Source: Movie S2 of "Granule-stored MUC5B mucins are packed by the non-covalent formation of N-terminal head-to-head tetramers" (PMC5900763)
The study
The authors examine how MUC5B, a large mucus-forming protein made by airway submucosal glands, is stored inside cells and what happens to it after secretion. They use recombinant protein, electron microscopy, and tissue from pigs and humans.

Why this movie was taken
It is the live-tissue part of the work. A single submucosal gland was dissected from tracheal trimmings of a human lung transplant donor, pinned in a chamber and continuously perfused with bicarbonate-containing buffer. The view is of its collecting duct after about 1 h of stimulation with 10 µM forskolin, at 36.6 °C. Imaging is differential interference contrast (DIC) with a 40x water immersion objective; no fluorescent marker is described, so grey levels show optical contrast, not a specific molecule. Single panel with black side borders; images 10 s apart; scale bar 20 µm. The printed "Field#" appears to be an image counter, not a clock.

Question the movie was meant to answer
What can be seen inside the duct of a stimulated gland, and does it change over time?

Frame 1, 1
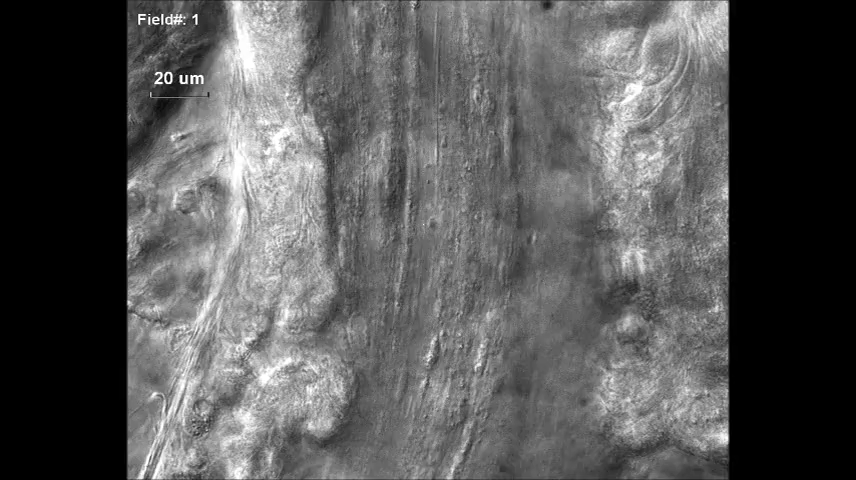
This is the collecting duct of a human tracheal submucosal gland, the channel that gathers acinar and tubular secretions and passes them toward the airway surface. In such glands, serous cells supply most of the fluid and antimicrobial proteins, while mucous cells release MUC5B, a very long polymer stored tightly condensed in granules. Forskolin raises cAMP, which opens CFTR and drives chloride, bicarbonate and water secretion. From other work, bicarbonate is thought to help mucin unpack by drawing off calcium and raising pH; flow could then draw the polymers into strands. The movie asks whether such structure exists inside a living duct and whether it moves or changes.

After about an hour of stimulation, the duct is open and filled with secretion. Thick, textured epithelium, bordered on one side by fibres that are probably connective tissue, encloses a lumen roughly 90 µm wide. The contents are not a uniform fluid: fine parallel strands run along the duct axis, with granular material and a few elongated clumps aligned among them. This suggests mucin drawn into bundles by flow, with the clumps perhaps less expanded mucus or cell debris. DIC cannot identify MUC5B, and one frame cannot show whether the material is flowing or stationary.

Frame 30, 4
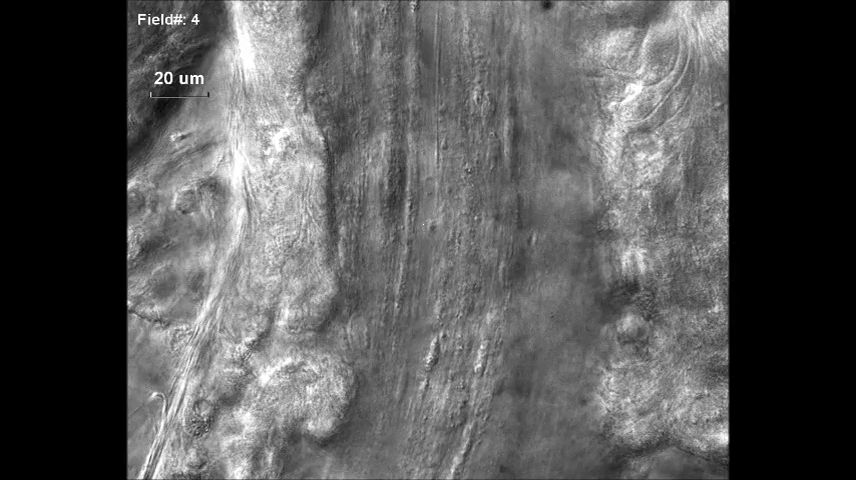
The duct's mucus is on the move, at more than one speed. Over about 30 s, the beaded strand, both elongated clumps and the broad granular bundle creep only 0.3–0.5 µm along the duct, while the wall stays within 0.1 µm and the epithelium does not contract. Between the strands, small granules in a smooth lane beside the beaded strand advance 4–5 µm toward the clumps, and a larger, out-of-focus body in or near the lane moves about 10 µm the same way. Faster material is therefore slipping past a cohesive, slowly yielding mucus bundle.

If the whole lumen moved at the bundles' pace, it would carry under 0.01 nl/min. Human tracheal glands under strong cholinergic stimulation deliver about 5 nl/min (PMC3419645), so secretion through this stretch is probably slow after an hour of forskolin, unless liquid that scatters no light runs by unseen. The shared direction suggests that the clumps lie downstream.

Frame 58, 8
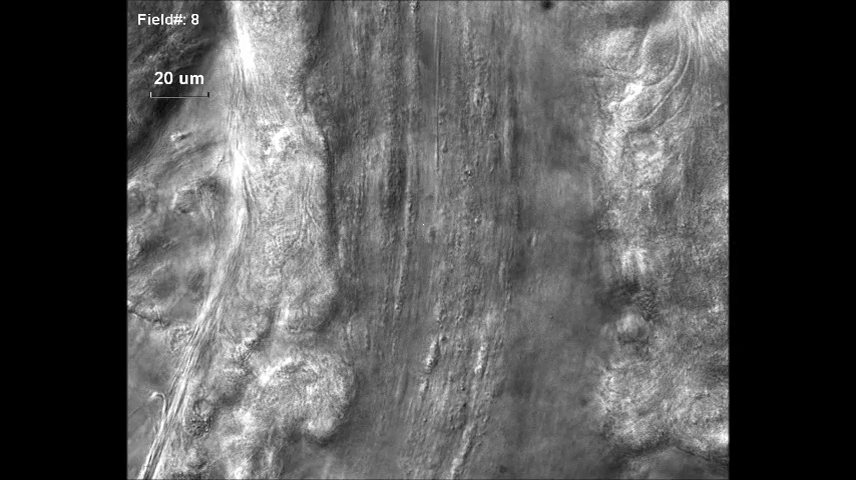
The mucus keeps flowing slowly as a coherent mass, with faster traffic in the gap beside it. Over 40 s, the beaded strand, both clumps and the granular bundle creep another 0.4–0.7 µm, about 0.01–0.02 µm/s. As a whole-lumen average, that would still carry less than 0.01 nl/min. The strands keep their arrangement as they move, with no visible stretching, swelling or dispersal, so visible mucin unpacking is not under way here.

Three small granules in the smooth lane next to the beaded strand advance roughly 6–7 µm each, supporting transport between strands. One of them passes close beside a darker, slower granule at the lane's edge. The out-of-focus body covers about 15 µm and slides along the flank of the nearer clump without visibly displacing it. This looks like loose mucus or liquid slipping past a stiffer bundle, at a slightly different depth for the blurred body. Most granules over the bundles travel with them, so they are probably embedded in the mucus network.

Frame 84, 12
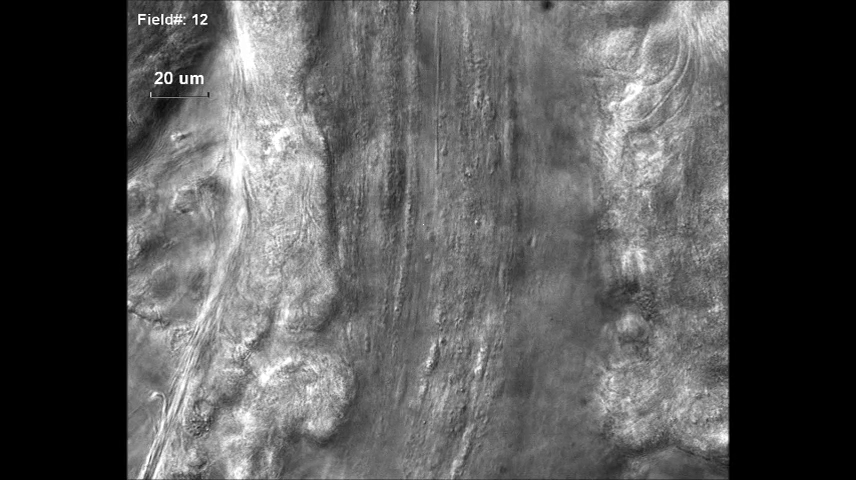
A small round granule now stands out in the smooth lane beside the beaded strand and shows plainly that the lane is flowing. It advances at every 10 s step, about 5 µm in 40 s or 0.13 µm/s, toward the clumps; two fainter granules behind it move the same way at a similar pace. The out-of-focus body, now beyond the nearer clump, covers another 14 µm and bends with the curve of the strands, so it follows the duct axis rather than drifting at random.

The bundles continue their own slow creep, 0.4–0.7 µm in this interval. Over about 110 s in all, the beaded strand has moved a little over 1 µm and the nearer clump close to 2 µm, against a wall that has not moved. They therefore make slow, steady progress rather than being held, and a jump-and-stick motion is not seen. The clumps and strands still show no swelling or break-up, so flow carries the mucus without visibly changing its form.

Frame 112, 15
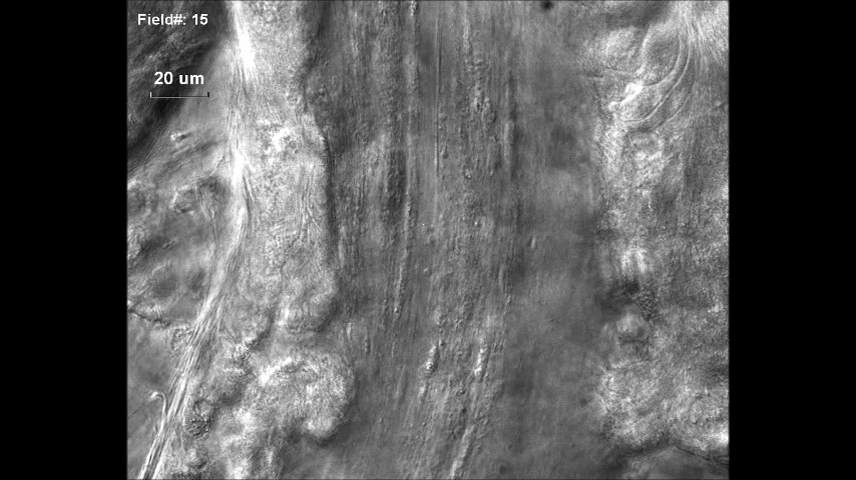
The lane between the bundles keeps sliding at its earlier pace: over 30 s, the round granule advances another 4–5 µm toward the clumps without pausing or fading, and a fainter granule upstream keeps step with it. The out-of-focus body moves on by about 11 µm, at 0.36 µm/s, more than twice as fast as the granule. Neighbouring layers of the duct's contents thus slide at different speeds, as in a sheared fluid whose stiffness varies from place to place.

The strands and both clumps creep roughly 0.5–0.6 µm the same way. Granules over the bundles travel with them and hardly wander, although a free 1 µm particle in water at this temperature would typically move about 6 µm along the duct in 30 s by Brownian motion alone. They are probably trapped in or bound to a gel, one that yields slowly. The strands also stay aligned while moving, perhaps because entanglement or bonds between mucins, together with continuing flow, preserve their order.

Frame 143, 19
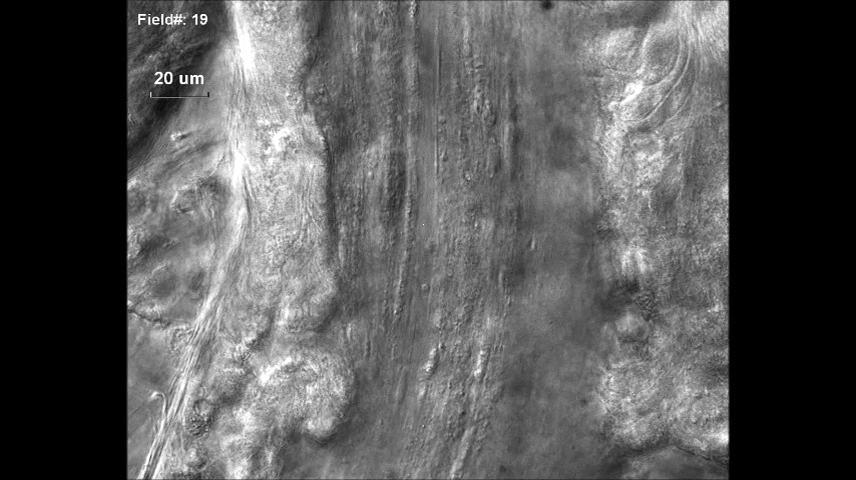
The loose lane keeps streaming past the slower mucus bundles. The round granule, about 2 µm across, in the smooth lane between the beaded strand and the broad granular bundle, advances at every 10 s step toward the two elongated clumps. It covers about 5–6 µm in 40 s, or 0.14 µm/s. A second, fainter granule behind it moves the same way at a similar pace until it overlaps a darker granule at the lane's edge, which itself moves only about 1.4 µm. The strands and clumps creep 0.5–0.7 µm while the wall stays put, and the faster out-of-focus body travels on past the clumps and out of view.

The granule's motion is steady, with almost no sideways wander, although a free particle this size in water should jitter by a couple of micrometres per step. It therefore probably rides in viscous, weakly linked mucus sliding between stiffer, slower bundles. Residual secretion or relaxing tension could drive it, and such a thin lane carries very little volume.

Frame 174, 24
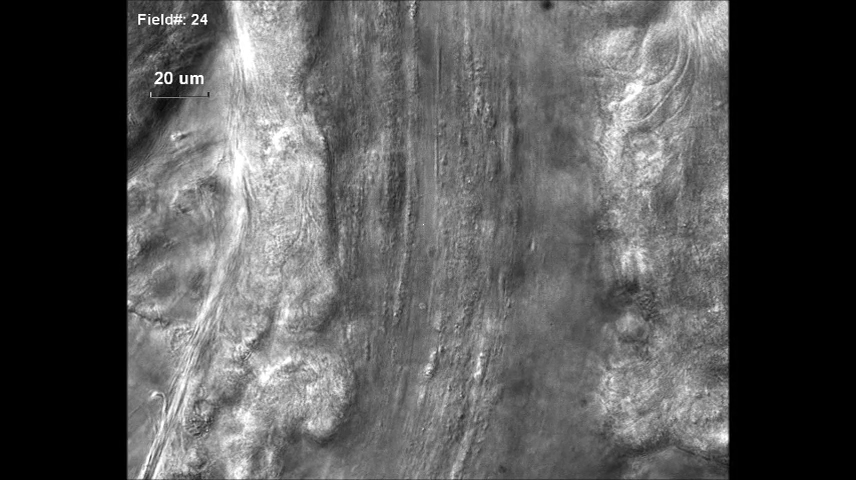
The lane between the bundles keeps sliding, probably with a velocity gradient across it. The mid-lane granule advances a further 6–7 µm toward the elongated clumps in 50 s, about 0.13 µm/s and close to its earlier pace, bending slightly with the curve of the strands. The darker granule at the lane's edge, next to the broad granular bundle, moves only about 1.7 µm the same way, and the bundle itself creeps about 1 µm. Slower movement toward a slow bundle is what shear in a viscous lane would produce, although a different depth or partial tethering could explain it too.

The mid-lane granule's steps vary by only a fraction of a micrometre, suggesting surroundings at least tens of times more viscous than water, or a weak gel being carried along. The beaded strand and clumps creep 0.6–0.9 µm while the wall stays within 0.1 µm, so the bundles are slow passengers rather than anchors. Such steady movement favours sustained gentle pressure, perhaps residual secretion, but slow relaxation of the mucus remains possible.

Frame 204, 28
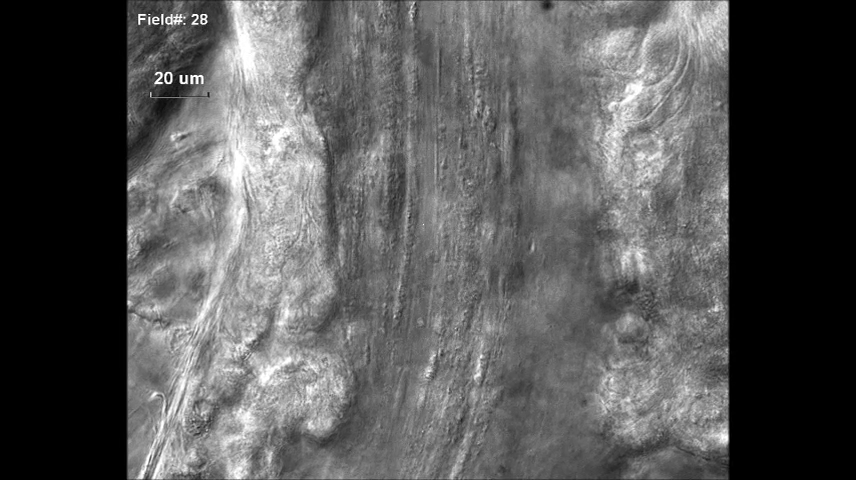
The lane of loose mucus keeps moving at a nearly unchanged rate and the bundles do not slow, which weakens relaxation as the cause and favours a steady push, probably residual secretion. The mid-lane granule moves another 5.5 µm or so toward the elongated clumps in 40 s, about 0.14 µm/s, in steps of roughly 1.2–1.5 µm. It has now covered about 17–18 µm over the last 130 s at nearly constant speed. Relaxing mucus should slow as its tension falls, unless its relaxation time is much longer than this.

The darker granule at the lane's edge moves about 1.5 µm, so that side is slow but not held. A faint round granule over the broad granular bundle creeps about 1 µm or less, as does the bundle around it. The beaded strand and both clumps advance 0.65–0.9 µm, slightly faster than they did at first, while the epithelium stays put. The bundles still show no visible unpacking as they are carried along.

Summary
Serous and mucous cells in a submucosal gland normally release fluid and condensed MUC5B, which expands, is drawn into strands and leaves through the collecting duct. Here, after about an hour of forskolin, the human duct is already packed with axial strands, granules and elongated clumps (clock 1).

Over 270 s these contents flow continuously in one direction while the wall stays within about 0.2 µm. The strands, clumps and granular bundle creep at about 0.01–0.02 µm/s, 3.5–5.5 µm in all, fastest near mid-duct and fading toward the walls. Beside the beaded strand, a smooth lane runs faster: its round granule covers about 40 µm at a nearly steady 0.15 µm/s (clocks 1–28), with fainter granules behind it at a similar pace. A blurred body moves faster still, about 0.36 µm/s, and leaves the field past the clumps (clocks 1–18). The mucus is therefore probably pushed by weak residual secretion, with looser material slipping past stiffer bundles. The clumps do not visibly unpack, and the epithelium does not contract.

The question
The movie largely answers it. The frames show aligned strands, some beaded, with granules and elongated clumps inside the duct of a stimulated gland. The arrangement persists, but all of it travels the same way: granules pass visibly between the strands from the start, and the strands and clumps follow slowly (clocks 1–28). In piglets, MUC5B can be stained inside the duct and leaves the gland as long bundles (PMC5596833), so the strands here are probably such bundles forming or leaving.

DIC cannot identify the strands as MUC5B. Because recording begins after about an hour of forskolin, with no unstimulated view, the movie cannot show how the strands formed, whether stimulation caused them or whether bicarbonate matters. The duct opening is not visible, so the downstream direction is inferred.

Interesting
First, the contents move at several speeds: the lane granule travels roughly seven to twelve times faster than the bundles, and the blurred body 20–30 times faster. Looser mucus or liquid may lubricate bundle transport. I am sure of the difference, but not of the cause, because depth and stiffness cannot be separated here. Tracer beads of several sizes, tracked at several depths and faster frame rates, would test it.

Second, the bundles creep together but not as one rigid plug: the clump nearer the lane moves about 5 µm, the other clump and the beaded strand about 4 µm, and a thin strand upstream about 7 µm. Entanglement or crosslinks that yield under shear could explain this; it is only a suggestion. Laser-cutting a strand, or adding a reducing agent or calcium chelator, should show recoil or freer sliding. The bundles do not slow over 270 s, which argues against relaxation as the driver.

Third, both clumps remain compact for 270 s despite bicarbonate perfusion outside the gland. They may be incompletely unpacked mucin or cell debris; identity is uncertain. MUC5B and DNA staining would distinguish these, and fresh forskolin with or without bicarbonate, imaged from the start, would test unpacking.

